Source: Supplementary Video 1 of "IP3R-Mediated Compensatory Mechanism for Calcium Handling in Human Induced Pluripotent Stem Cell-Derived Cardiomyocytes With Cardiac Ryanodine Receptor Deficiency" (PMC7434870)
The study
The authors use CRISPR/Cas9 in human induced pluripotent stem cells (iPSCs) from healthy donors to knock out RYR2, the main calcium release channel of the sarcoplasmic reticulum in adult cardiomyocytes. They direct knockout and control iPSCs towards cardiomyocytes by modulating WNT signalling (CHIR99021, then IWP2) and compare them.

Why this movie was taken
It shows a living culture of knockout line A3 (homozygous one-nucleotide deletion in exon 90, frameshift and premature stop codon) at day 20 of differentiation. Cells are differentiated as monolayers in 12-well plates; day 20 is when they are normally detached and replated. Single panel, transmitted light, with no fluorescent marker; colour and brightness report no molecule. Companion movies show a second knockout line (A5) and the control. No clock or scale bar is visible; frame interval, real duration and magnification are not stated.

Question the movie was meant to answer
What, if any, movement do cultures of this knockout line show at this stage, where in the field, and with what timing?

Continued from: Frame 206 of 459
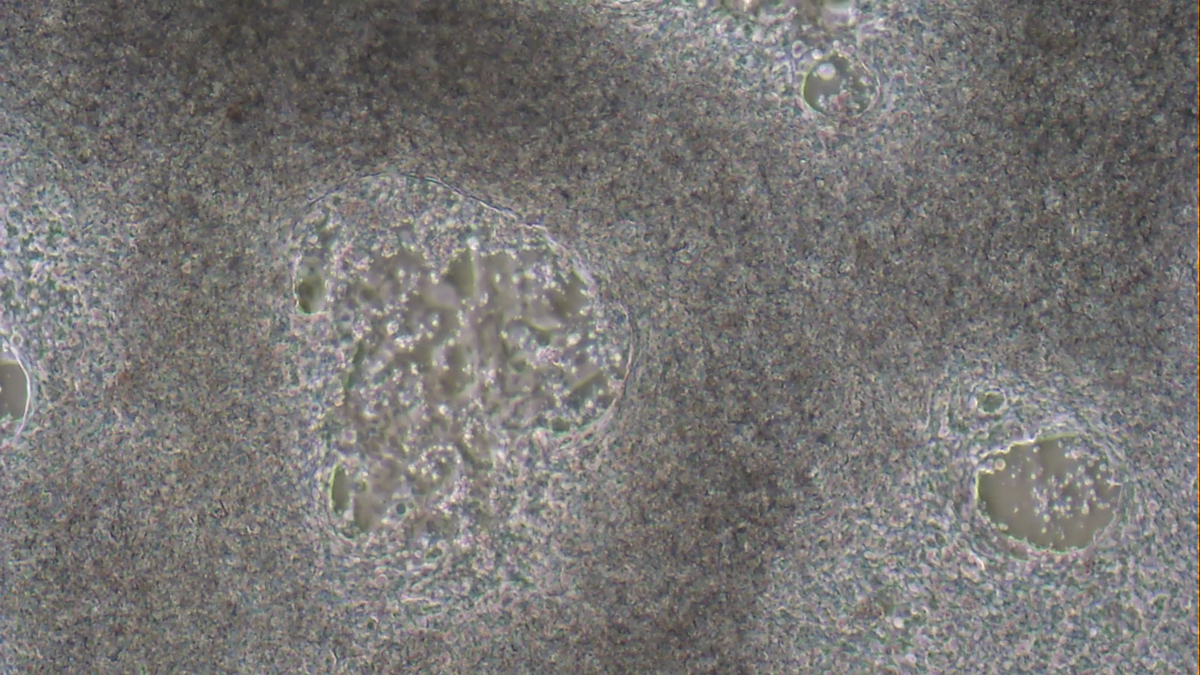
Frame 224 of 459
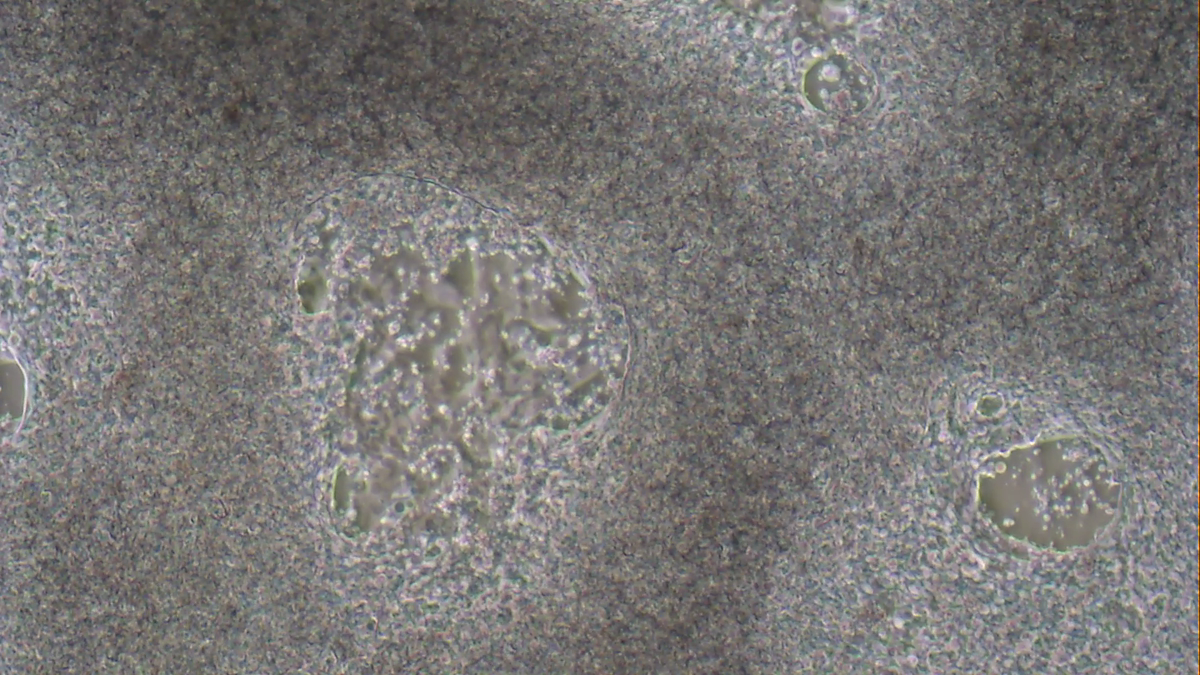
The knockout sheet relaxes, completing a fourth twitch. The tissue between the far gap and the central gap shortens a little more just after the last frame, reaching its peak near frame 208. It then lets the far gap's rim and the opening at the central rim slip apart smoothly, with nearly all of the release done by about frame 215. In the dense sheet across the central gap, the upper gap and the small opening beside the larger gap also move apart, mostly by about frame 218, and the central rim eases back inward.

As the sarcomeres let go, the stretched, less active neighbouring tissue probably recoils elastically and restores the resting shape. The cells have now repeated the cycle four times in the same places, with no loss of movement, so calcium supply and removal appear to keep up from beat to beat without RYR2. If the rhythm holds, the next contraction should start near frame 257 or 258.

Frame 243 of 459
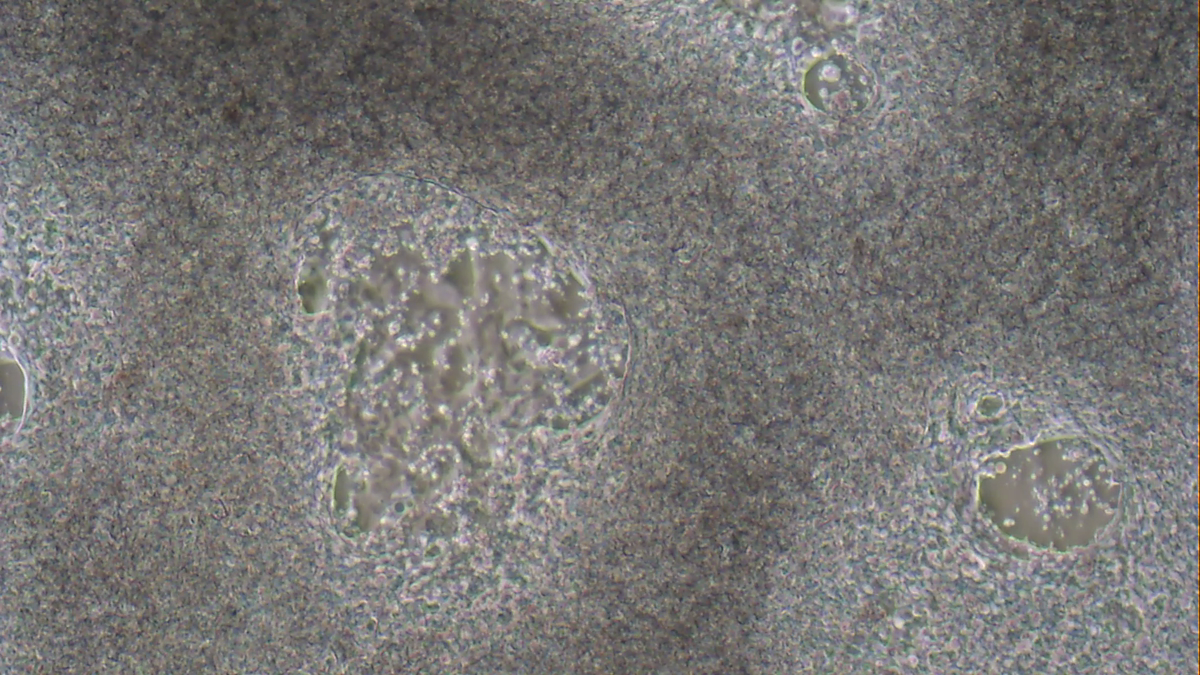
The knockout sheet rests after its fourth twitch. The small openings along the central gap's rim, the far gap and the dense tissue across the central gap keep their spacing, and the loose cells in the central gap are not tugged. Neither beating region fires visibly on its own, which fits a shared trigger.

Each twitch so far has taken roughly 10 to 15 frames from onset to near-complete release, out of a cycle of about 55, so the cells spend most of each cycle relaxed. The sarcomeres therefore have time to let go fully, and calcium is probably held low by SERCA and sodium-calcium exchange while the pacemaker cells depolarize toward threshold. This rest falls within the expected pause, so it neither strengthens nor weakens the predicted onset near frame 257 or 258.

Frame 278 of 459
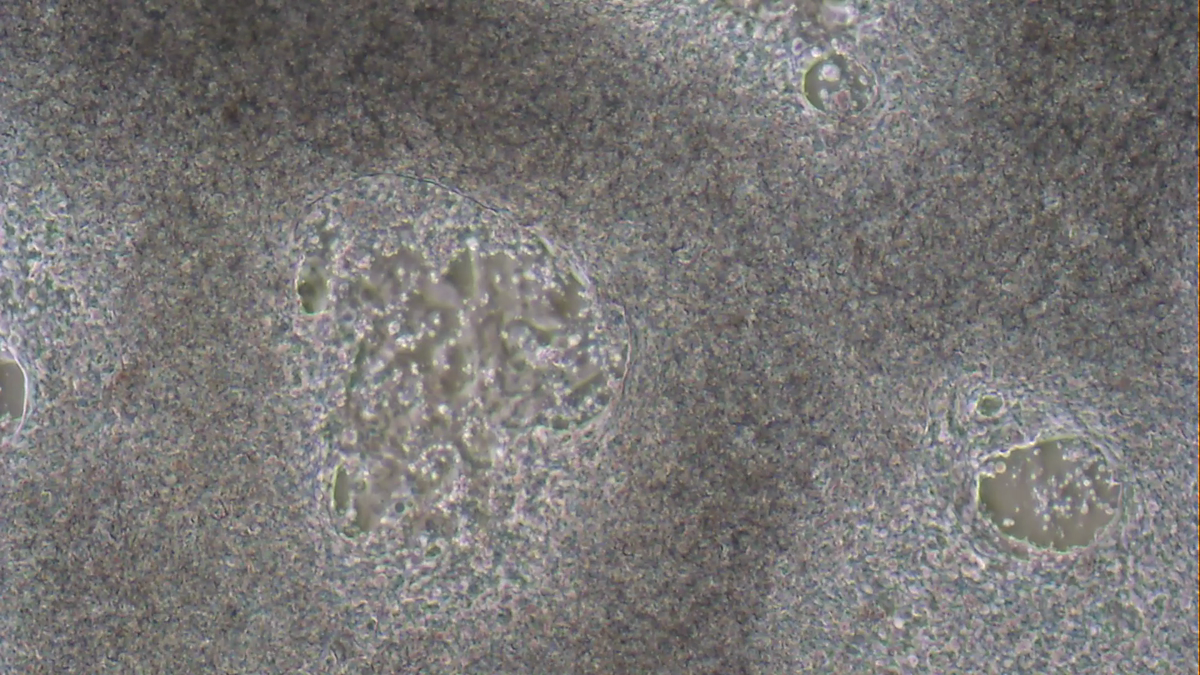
The knockout sheet fires a fifth time and relaxes again within this interval. The cells are at rest through about frame 256, begin to shorten by frame 258 and are near full shortening at frame 261 to 263. The dense sheet draws the upper gap and the small opening beside the larger gap together by about 1.5% of their separation, as strongly as in earlier beats. Across the central gap, the tissue between it and the far gap follows about two frames later and shortens by a similar fraction. It has let go by about frame 269, and the dense side by about frame 273.

The onset falls at the predicted time, so four intervals now agree on a rhythm of roughly 55 frames. Both regions join in again and in the same order, which supports one trigger spreading through the sheet. The pacemaker therefore appears to keep time without RYR2 release, probably through surface-membrane currents, and each action potential still brings in enough calcium to shorten the sarcomeres. Full return to rest again argues against contracture.

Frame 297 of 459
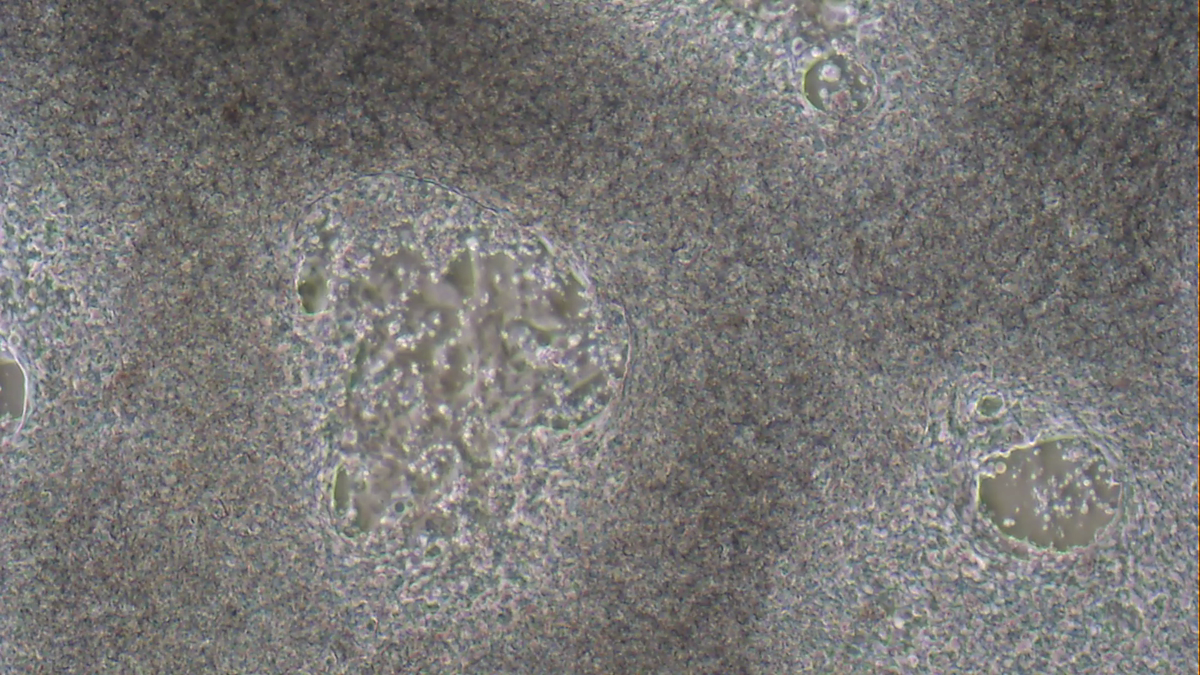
The knockout sheet rests after its fifth twitch. Between the far gap and the central gap, the tissue keeps the facing rim and the small opening the same distance apart, so it neither shortens again nor creeps further apart. Relaxation was therefore essentially complete by the last note.

Across the central gap, the dense region also stays quiet: the larger gap, the small opening beside it and the upper gap keep their spacing apart from a last trace of settling. Neither region gives a late or independent beat.

The absence of extra beats fits one dominant pacemaker, with the cells probably depolarizing slowly toward threshold. With intervals of about 55 frames, the next contraction should begin near frame 312.

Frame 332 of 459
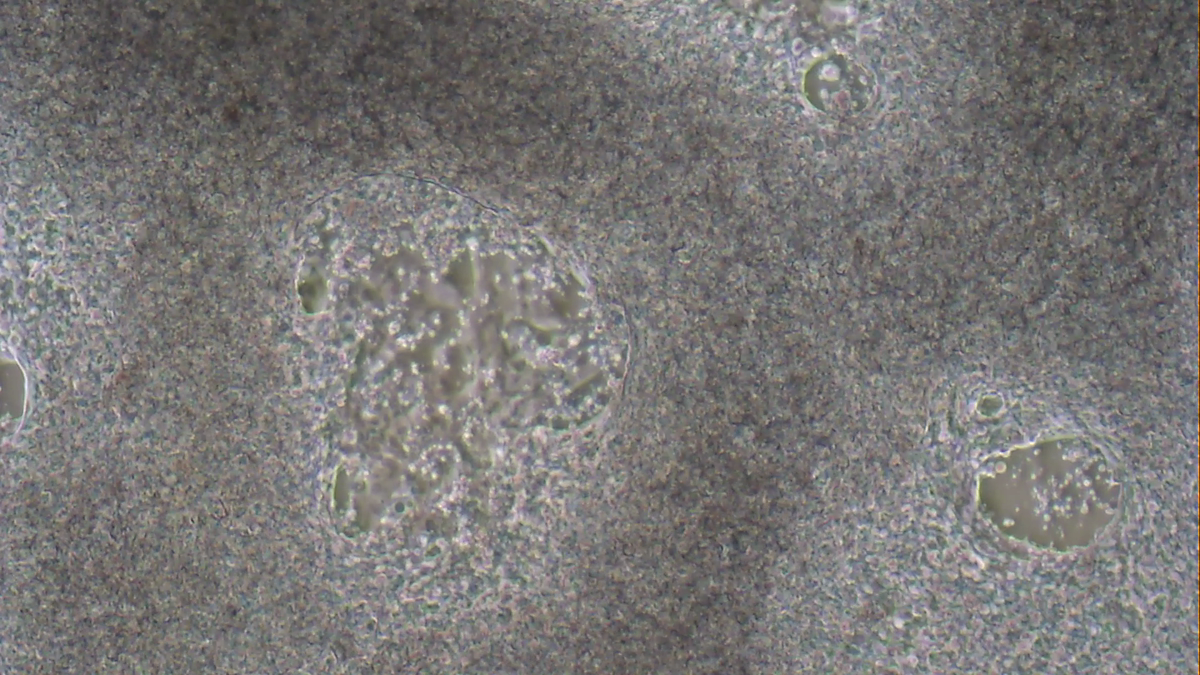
The knockout sheet fires a sixth time, on schedule, and relaxes. The cells rest through frame 311, start to shorten at about frame 312 and are near full shortening by frames 315 to 318. In the dense sheet, the upper gap and the small opening beside the larger gap are drawn together by about 1.5% of their separation, then return by about frame 328. Between the far gap and the central gap, the tissue follows about two frames later, drawing the far gap's rim and the opening at the central rim together, and has let go by about frame 324, so the spacing at the end matches the start.

The onset falls at the predicted time, and five successive intervals now fit about 55 frames. This supports a steady pacemaker working without RYR2 release, probably through surface-membrane currents, although no current or calcium is measured here. The dense side again leads the far side, as a single trigger spreading through gap junctions would produce.

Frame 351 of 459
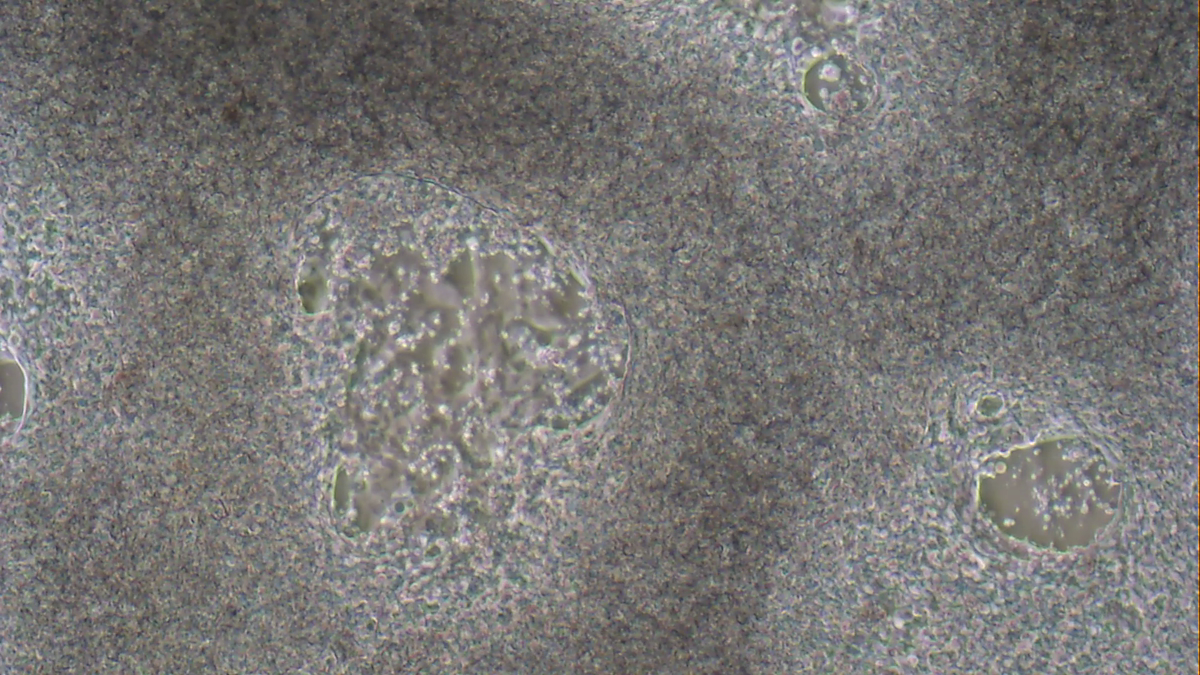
The knockout sheet rests after its sixth twitch. Between the far gap and the central gap, the tissue keeps the facing rim and the small opening at the same spacing. Across the central gap, the larger gap and its small opening also hold still, so the dense region shows no late or independent beat.

After six contractions the tissue still settles to a stable resting length. Cytosolic calcium is therefore probably brought low enough between beats for the sarcomeres to let go, with no visible sign of tension building up. This quiet falls inside the expected pause and adds little about the rhythm itself. With onsets about 55 frames apart, the pacemaker should next reach threshold near frame 367.

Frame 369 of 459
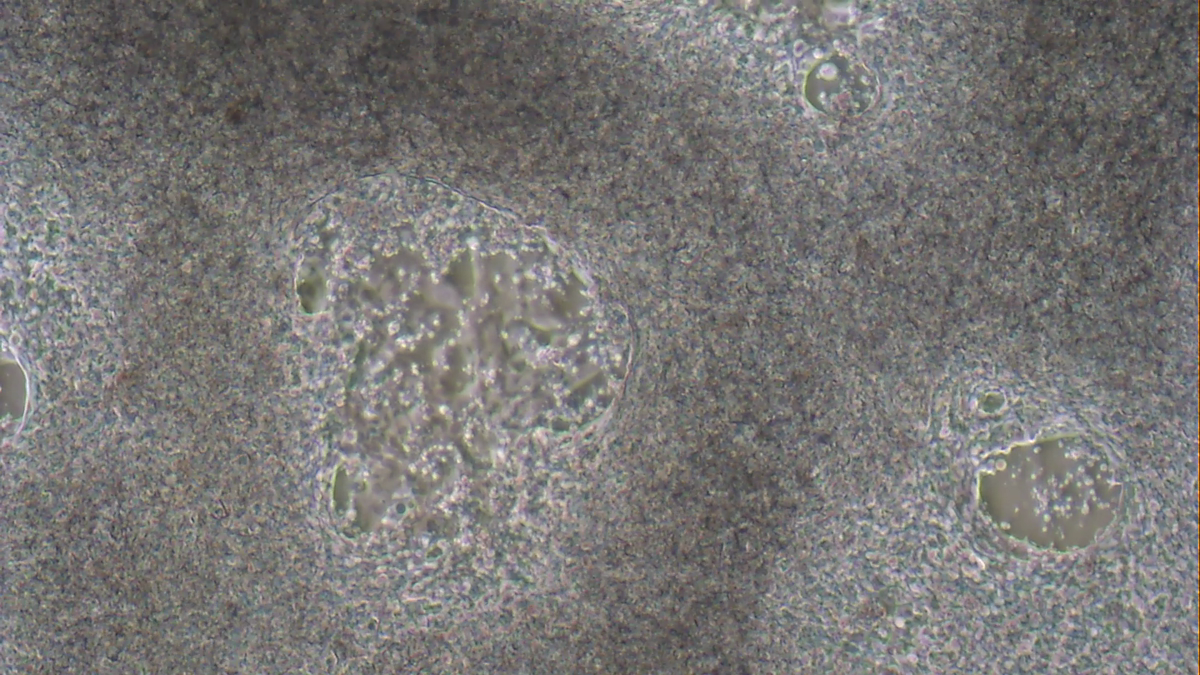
The knockout sheet begins its seventh contraction, again on schedule. Its cells rest through frame 366 and have largely shortened by the current frame. The dense sheet across the central gap draws the upper gap and the small opening beside the larger gap toward each other, and pulls the central gap's facing rim outward. On the opposite side, the far gap's rim and the opening at the central rim have only begun to move closer together.

The dense region is therefore again ahead of the far side by a frame or two, as in the earlier beats. The fixed order favours excitation spreading from the dense side through gap junctions over two independent pacemakers, although passive pulling could contribute to the first movement on the far side.

Six successive intervals now fit about 55 frames. Pacemaking and calcium delivery to the sarcomeres thus appear to persist without RYR2, probably through surface-membrane currents. Relaxation is still to come.

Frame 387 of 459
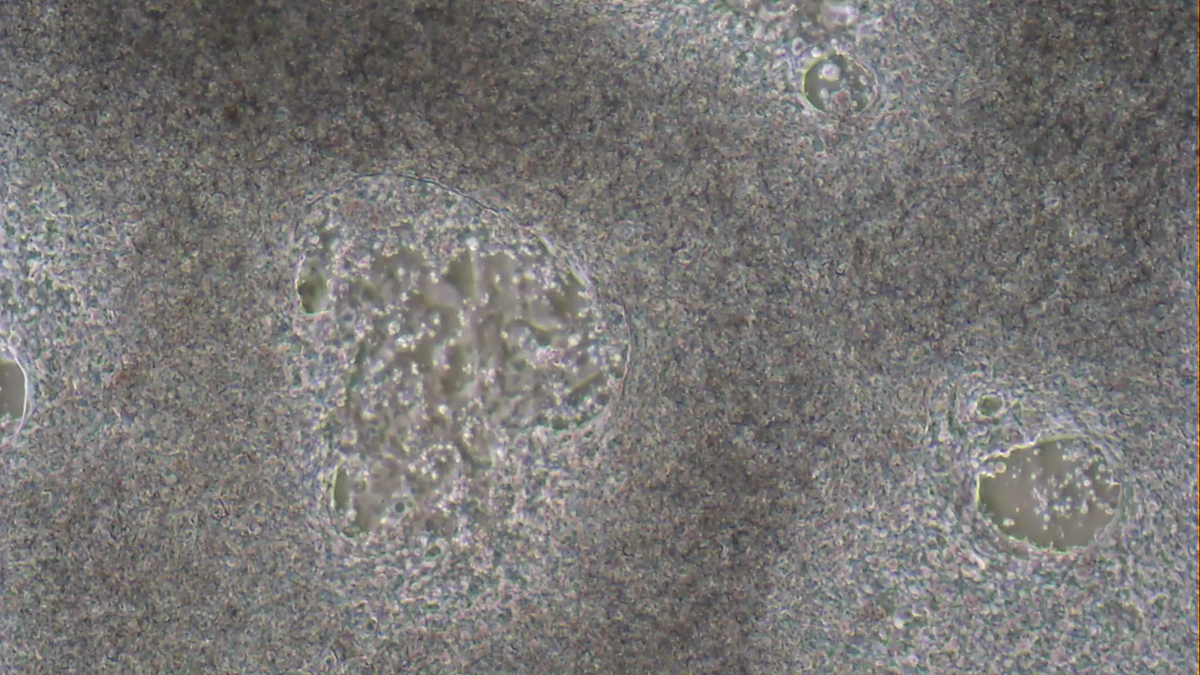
The knockout sheet relaxes, completing a seventh twitch. On the far-gap side, the tissue shortens strongly after the last note, drawing the opening at the central gap's rim closest to the far gap around frames 372 to 373. It then lets the two slip apart, with nearly all of the release done by about frame 380. Across the central gap, the small opening beside the larger gap moves away from the upper gap again, mostly by about frame 382, and the facing central rim eases back inward by the current frame.

The far-gap side did most of its shortening after the dense side had nearly finished its own. That supports a short delay between the regions of one to two frames, which conduction through the sheet, slower force build-up or both could produce. Full release again implies that cytosolic calcium falls between beats, probably through SERCA and sodium-calcium exchange, despite the loss of RYR2. At about 55 frames per cycle, the next contraction should begin near frame 422.

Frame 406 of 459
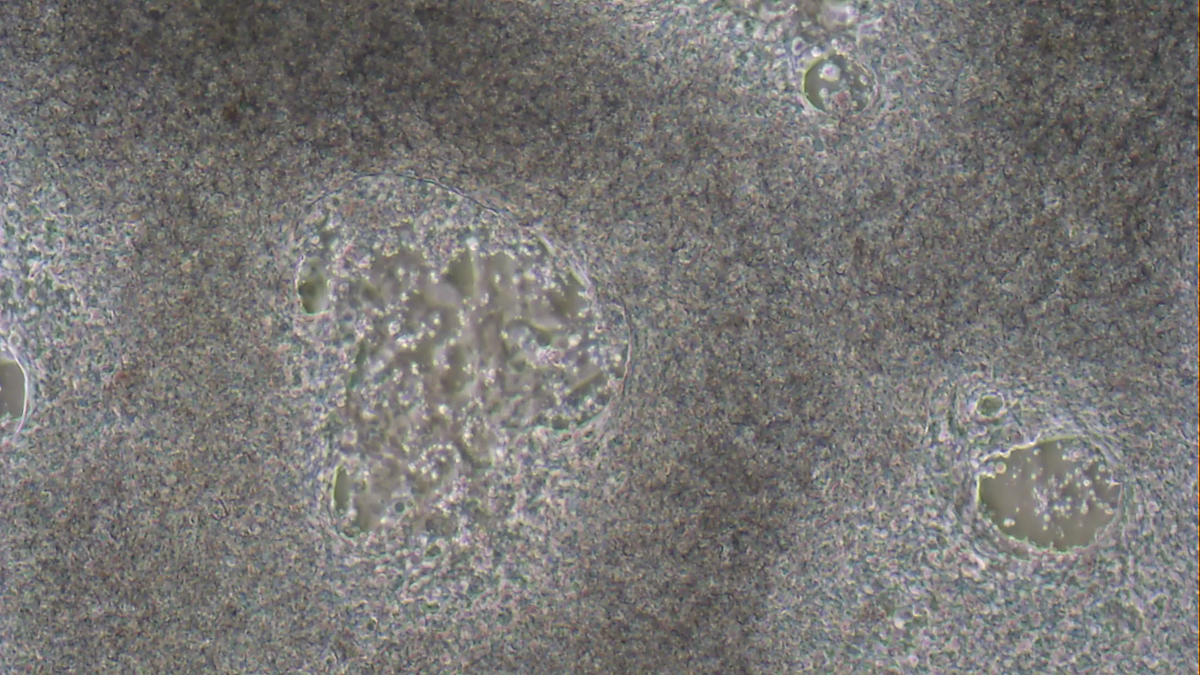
The knockout sheet rests after its seventh twitch. In the dense region across the central gap, the larger gap and the small opening beside it keep the same shape and spacing. The far gap and the opening at the central gap's rim also hold still. Relaxation was therefore complete, or very nearly so, by the last note, and neither region fires visibly on its own.

The sarcomeres are probably disengaged at low cytosolic calcium while pacemaker cells depolarize toward threshold. Stillness does not mean calcium is constant: small local releases, for instance through IP3 receptors, could occur without moving the tissue, and transmitted light would not reveal them. This quiet lies within the expected pause, so it does not test the rhythm further; the prediction of a contraction starting near frame 422 stands.

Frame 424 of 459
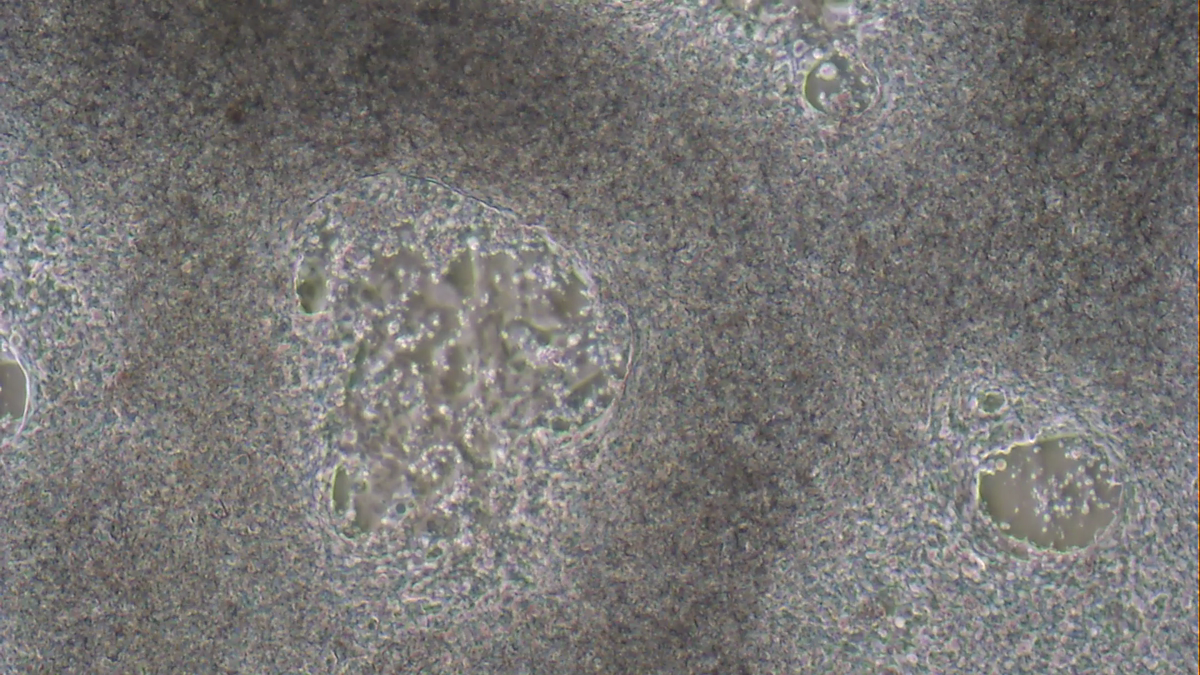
The knockout sheet begins its eighth contraction, at the predicted time. Its cells rest until about frame 421 and have largely shortened by the current one. The dense region draws the small opening beside the larger gap toward the upper gap and pulls the central gap's facing rim slightly outward. On the opposite side, the far gap's rim and the opening at the central gap's edge have begun to approach each other. The dense side leads by a frame or two, as in every earlier beat, which favours one trigger spread through gap junctions over independent pacemakers.

From the first onset to this one, the cycle averages about 54.8 frames and varies by only about a tenth of a frame, so the pacemaker keeps a very steady beat without RYR2 release. Membrane currents such as HCN, with calcium entry through L-type channels, probably set the rhythm and supply much of the trigger for shortening, though IP3-receptor release could add to it. Comparing rate or strength with normal cells would need the control culture and a time scale. Relaxation is still to come.

